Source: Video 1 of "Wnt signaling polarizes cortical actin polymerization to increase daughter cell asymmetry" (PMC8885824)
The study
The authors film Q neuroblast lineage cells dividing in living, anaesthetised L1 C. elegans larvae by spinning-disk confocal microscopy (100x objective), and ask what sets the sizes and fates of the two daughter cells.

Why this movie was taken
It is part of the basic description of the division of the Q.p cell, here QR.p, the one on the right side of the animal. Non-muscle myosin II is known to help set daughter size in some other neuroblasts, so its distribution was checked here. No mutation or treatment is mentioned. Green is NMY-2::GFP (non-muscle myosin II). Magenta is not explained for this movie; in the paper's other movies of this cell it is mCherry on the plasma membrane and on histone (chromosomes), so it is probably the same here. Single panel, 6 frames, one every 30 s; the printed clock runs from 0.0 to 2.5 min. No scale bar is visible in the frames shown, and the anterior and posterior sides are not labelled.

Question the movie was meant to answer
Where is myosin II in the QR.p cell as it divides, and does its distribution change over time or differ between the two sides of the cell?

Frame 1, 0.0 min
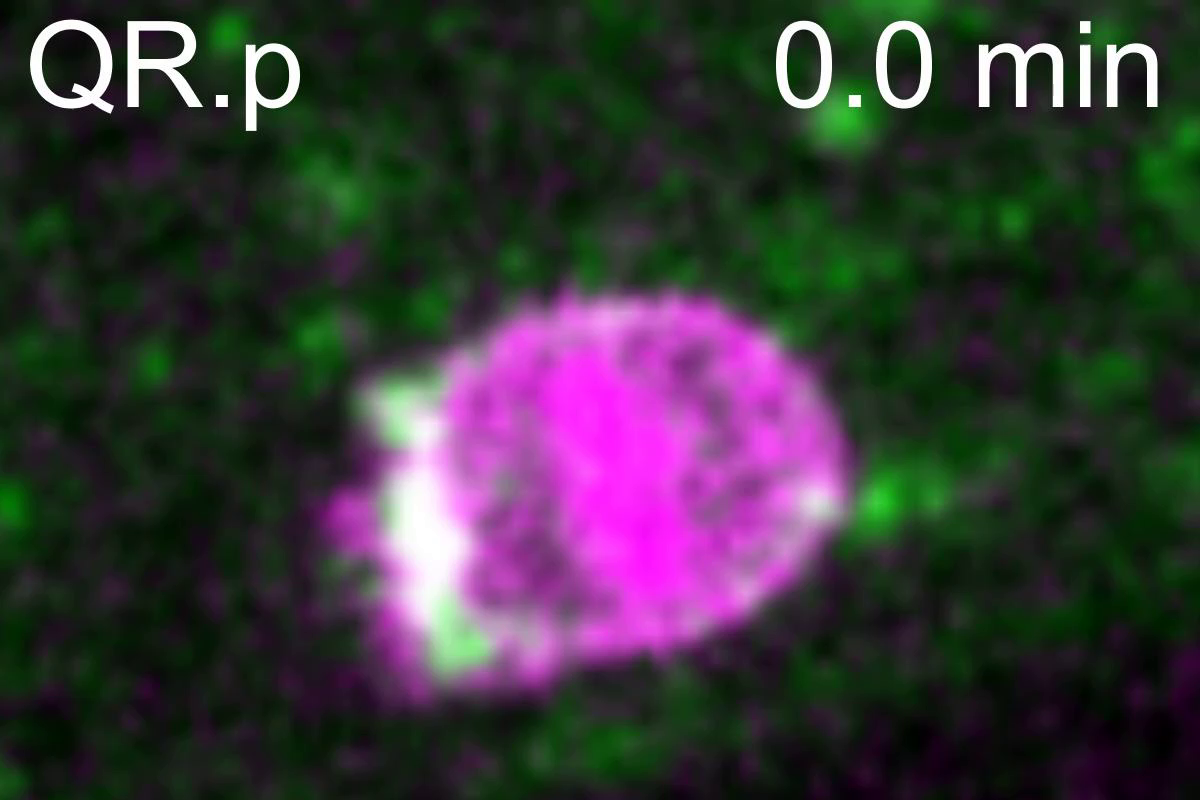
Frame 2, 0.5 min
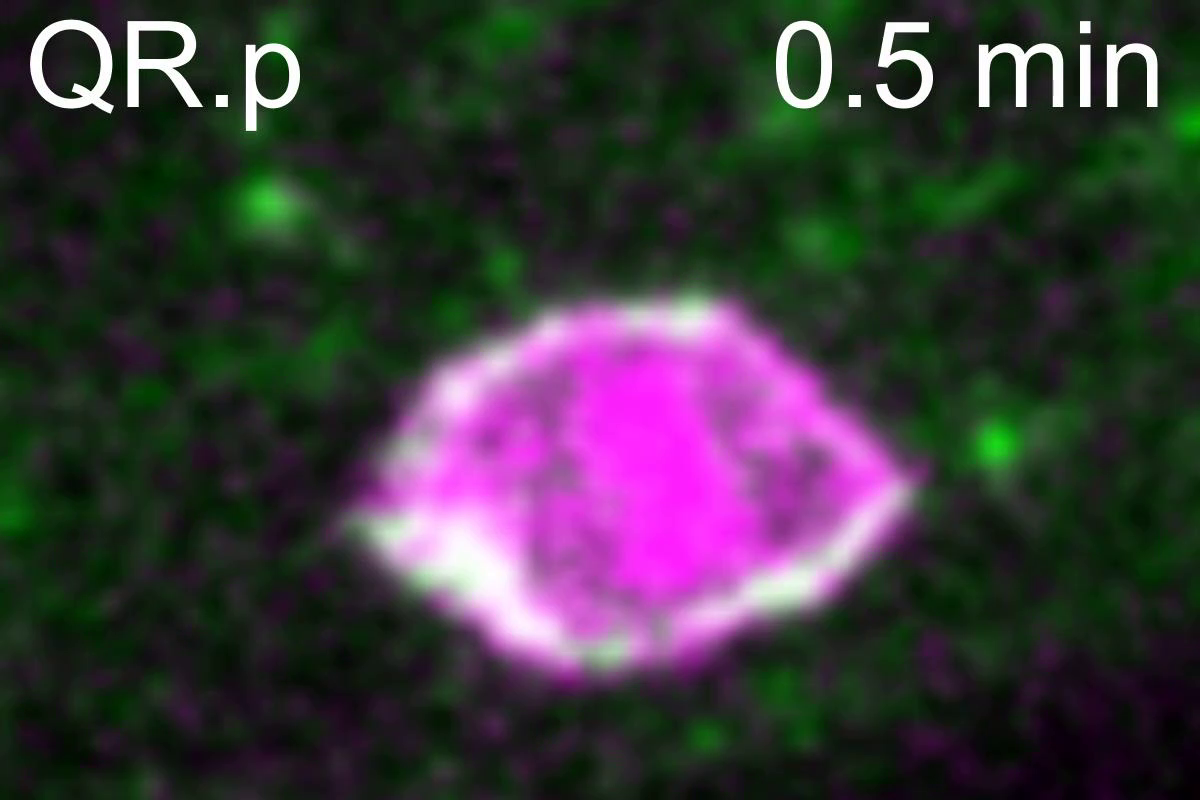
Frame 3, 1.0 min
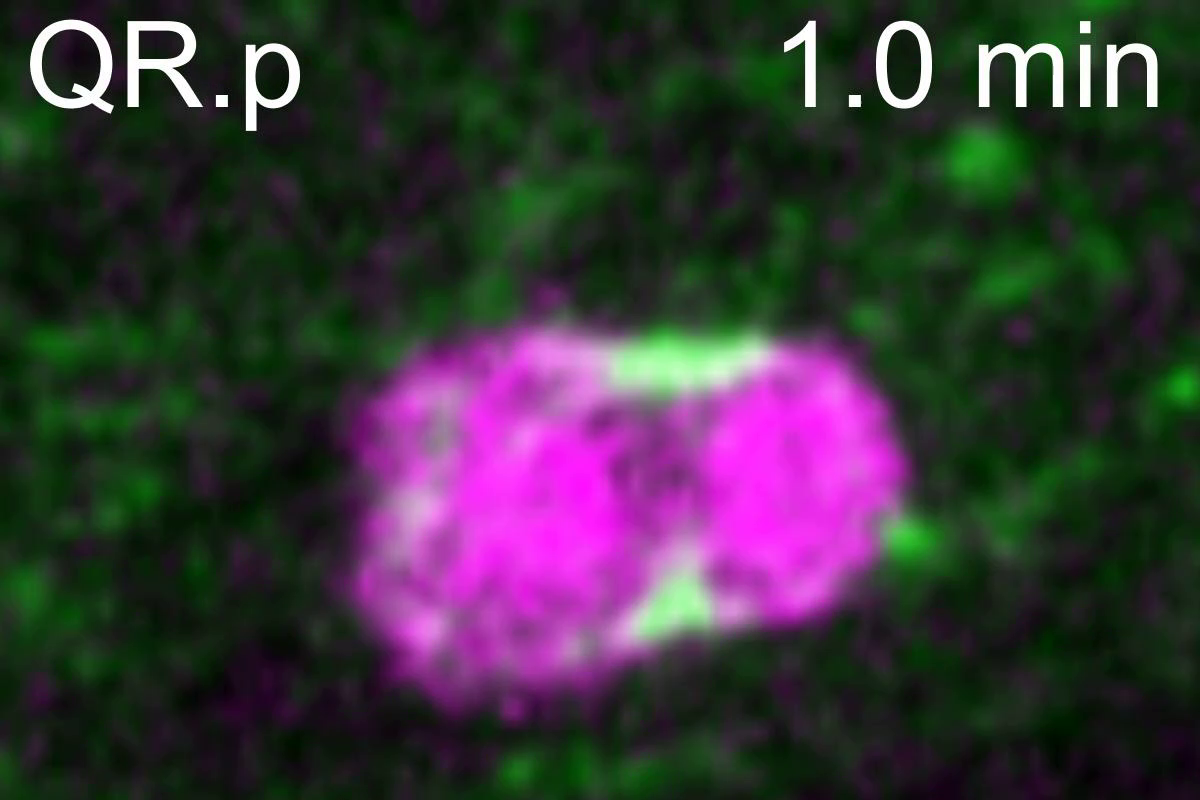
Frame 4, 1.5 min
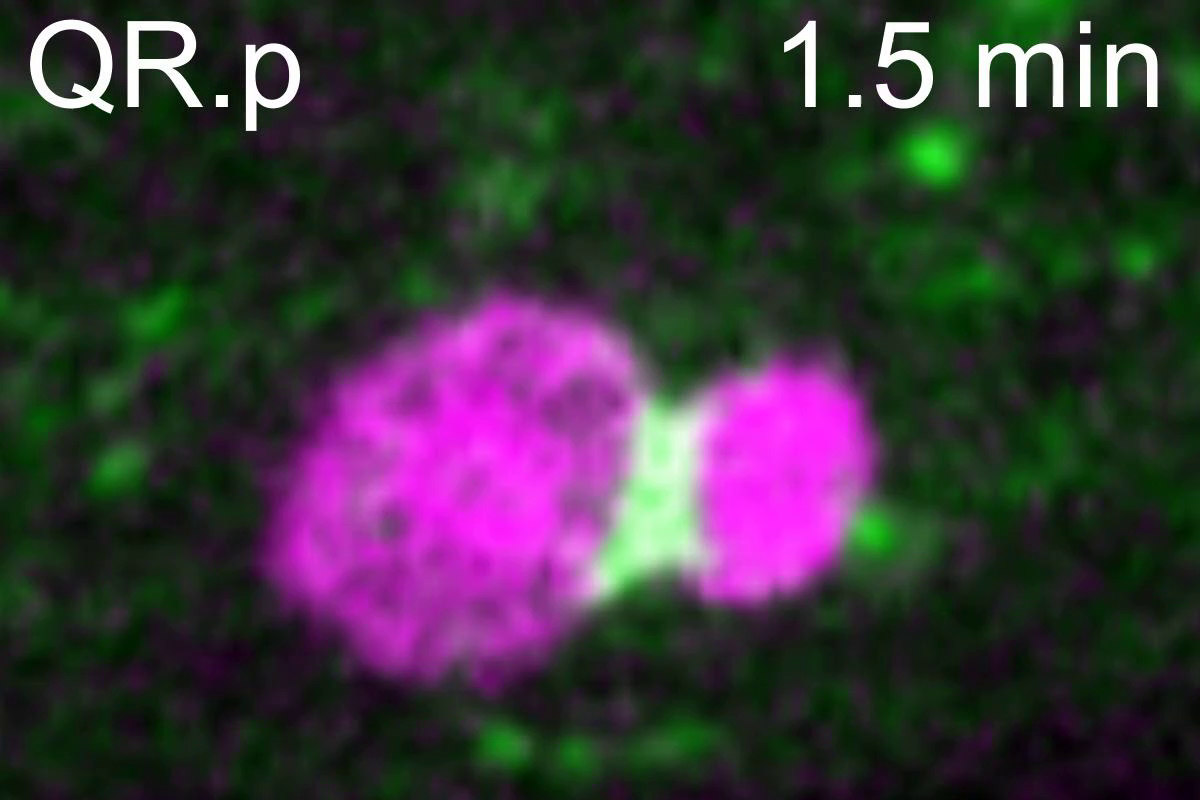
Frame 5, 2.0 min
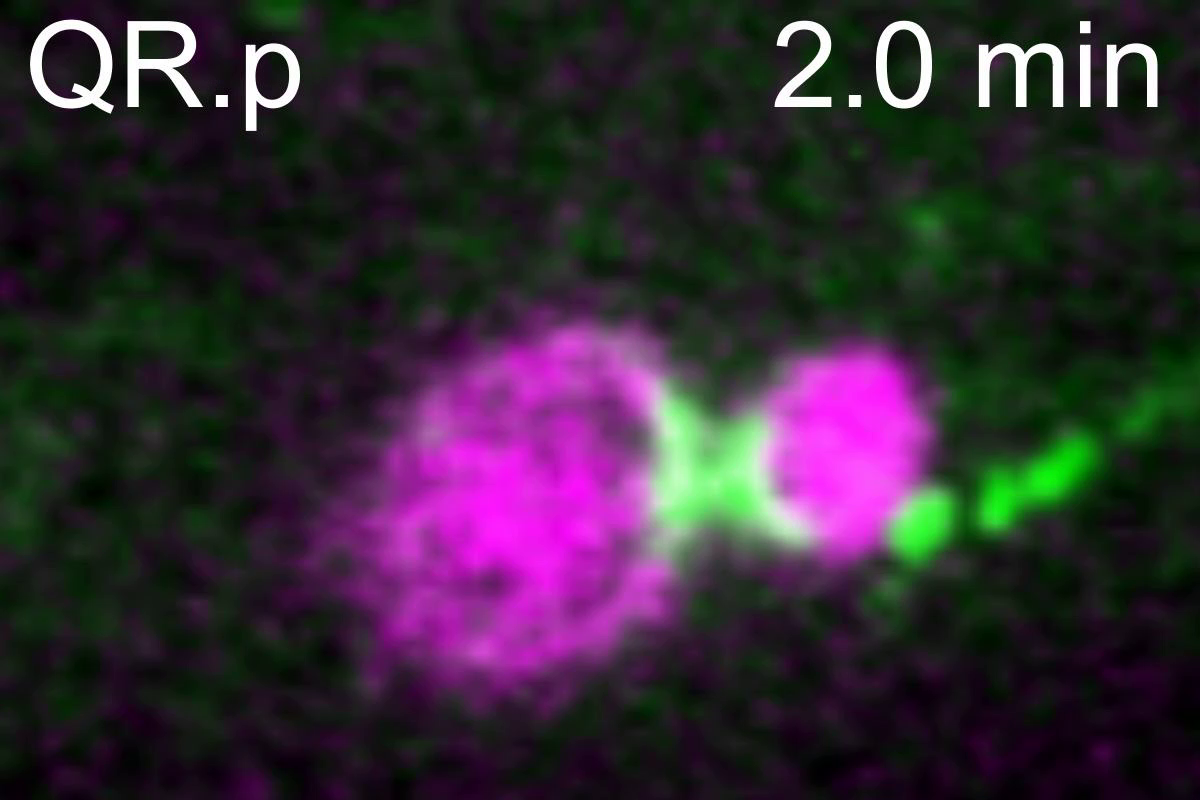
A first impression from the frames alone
Early myosin II bias lies on the future larger-daughter side and is lost as the furrow assembles. Seen: at 0.0 min the thickest NMY-2 forms a band across the end that later belongs to the larger daughter. At 0.5 min the brightest NMY-2 is still in that half but has moved onto one flank. By 1.0 min only weak patches remain there and the signal is concentrated at the furrow. Established: in Q.a, myosin has been reported enriched on the side that makes the smaller daughter, so this is the opposite polarity. Inference: the band could be a myosin store that feeds the ring, a pre-anaphase restraint whose release lets that side expand, or a leftover of migration or the previous division. Against a general role, the companion QL.p movie looked nearly even and later multi-cell work reported no significant Q.p asymmetry. The bias may therefore be transient and missed when only later stages are scored.

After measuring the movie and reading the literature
Myosin briefly marks future larger daughter, one cell
In one filmed worm nerve-precursor cell (1 of 2 cells filmed with this label), the motor protein myosin is briefly about 2.5 times stronger at the end that becomes the larger daughter, on an edge with dense membrane, and evens out within a minute as the cleavage ring forms.

First, what is missing. The finding rests on one QR.p cell. No second QR.p cell with labelled myosin is available, actin and myosin were never imaged together, and the key band is partly saturated. The cause is therefore untested.

QR.p is a neuroblast that migrates forward, rounds up, and divides into a large anterior cell and a small posterior cell that dies. In this one cell, while the chromosomes form an unsplit plate, cortical NMY-2 at the future larger-daughter end is 2.4-2.7 times that at the other end. Thirty seconds later it is 1.6 times, and once chromosomes have separated the ends are about equal and myosin sits at the furrow. The first difference, 56.6 grey levels, is well outside a background null (max 29.8); the second, 35.9, barely exceeds its maximum of 32.0. That null does not speak to variation between cells.

The first reader did not note that the myosin band lies on an equally sharp, saturated membrane band with a protrusion outside it. The edge may be folded, tilted or overlapping. Over the whole sector membrane is balanced, so membrane alone is a poor explanation, but clipping (a quarter of band pixels in magenta) prevents a local ratio.

The favoured reading, an inference, is that NMY-2 sits in the anterior actin-rich edge. The F-actin movie of another QR.p cell is anterior-biased in 4 of 5 scored metaphase frames, but 1.07 in the fifth, and some masks were imperfect. The paper reports about 3-fold anterior F-actin at late metaphase. Against it, F-actin stays through cytokinesis while myosin leaves, and ARX-2 by eye marks both ends at metaphase. Feeding of the ring and release of a restraint remain untested.

It did not clearly repeat: 0 of 1. QL.p is even at 0.0 min (0.98), rises to 2.01 at 1.0 min, but that 30.4 grey-level difference is inside its null (max 47.1).

The source paper says only that NMY-2 is homogeneous around the ingressing furrow, and the two figures viewed, 1 and S1, plot no NMY-2. The nearest paper, PMC11125515, scored metaphase too and found no significant Q.p asymmetry, so 'only later stages were scored' fails; brevity or pooling of QR.p with QL.p is possible but unproven. Myosin on the larger-daughter side is known in the NSM neuroblast, and its anaphase clearance in fly neuroblasts.

Verdict: a real feature of one cell, of a known kind, not supported as a general rule. The test is several QR.p cells, unsaturated, every few seconds, scored apart from QL.p.

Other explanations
1. Geometry: a fold, tilt or overlap brightens both channels, with no true NMY-2 enrichment per membrane (about 25%). For: coincident saturated magenta band. Against: sector-normalised A/P about 2.4 at 0.0 min and equal sector membrane (180.0 versus 180.5). Clipping keeps it alive.
2. Regulated anterior myosin polarity cleared at anaphase, as in NSM or fly neuroblasts (about 15%). For: the QL.p anterior excess at 1.0 min. Against: that value is within background variation; QL.p is even at 0.0 min (0.98); PMC11125515 found no significant Q.p asymmetry in any phase.
3. Signal from a neighbouring cell or a previous-division remnant (about 10%). For: nmy-2 signal in surrounding tissue; a sister QR.a abuts the anterior end in another QR.p movie. Against: the band is inside the magenta outline and no other Q cell is visible in the field.
4. Noise or display clipping alone: excluded at 0.0 min, only narrowly at 0.5 min.

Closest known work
Nearest: PMC11125515 (opened). Endogenous NMY-2::GFP in Q.a and Q.p: no significant Q.p A/P asymmetry from metaphase to cytokinesis; raw averages lean toward the dying-daughter side, opposite to this band. Its nmy-2(ts) mutants reduce Q.p size asymmetry. Its example Q.p images are QL.p; the supplementary cell counts were not available to me. What is left as new: one QR.p cell with a brief metaphase anterior band, against that result.
PMC7527206 (opened): NSM neuroblast NMY-2 on the larger-daughter side before and at metaphase (1.88- and 1.67-fold), pig-1 dependent. Same polarity, other cell.
PMC5680339 (opened): fly neuroblast myosin clears first from the larger-daughter cortex at anaphase; photoconverted apical myosin reaches the furrow. Differs: metaphase myosin nearly uniform.
PMC10331462 (opened): fly neuroblast apical SCAR/Arp2/3 membrane protrusions in metaphase, dispersing at anaphase. Differs: Arp2/3 limits apical myosin there.
PMC9928585: title and abstract only. Ou et al. 2010 (ref 3): not opened; known here through PMC11125515.

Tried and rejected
Loose ring bins along the cell axis: missed the inner band. First polar script ran out of memory. Whole-cell translated null: too few QR.p placements, replaced by the sector null. Ratios after subtracting cytoplasm or local background: 2.4-5.6 and 1.4-2.2 in QR.p frames 1-2, but unstable in QR.p frame 3 and in QL.p, so not used. The reader's 'QL.p nearly even' holds clearly at 0.0 min only. Ring supply cannot be tested by intensity here. ARX-2 and WVE-1 movies were inspected by eye only. QR.p leading-edge myosin was searched for and not found.

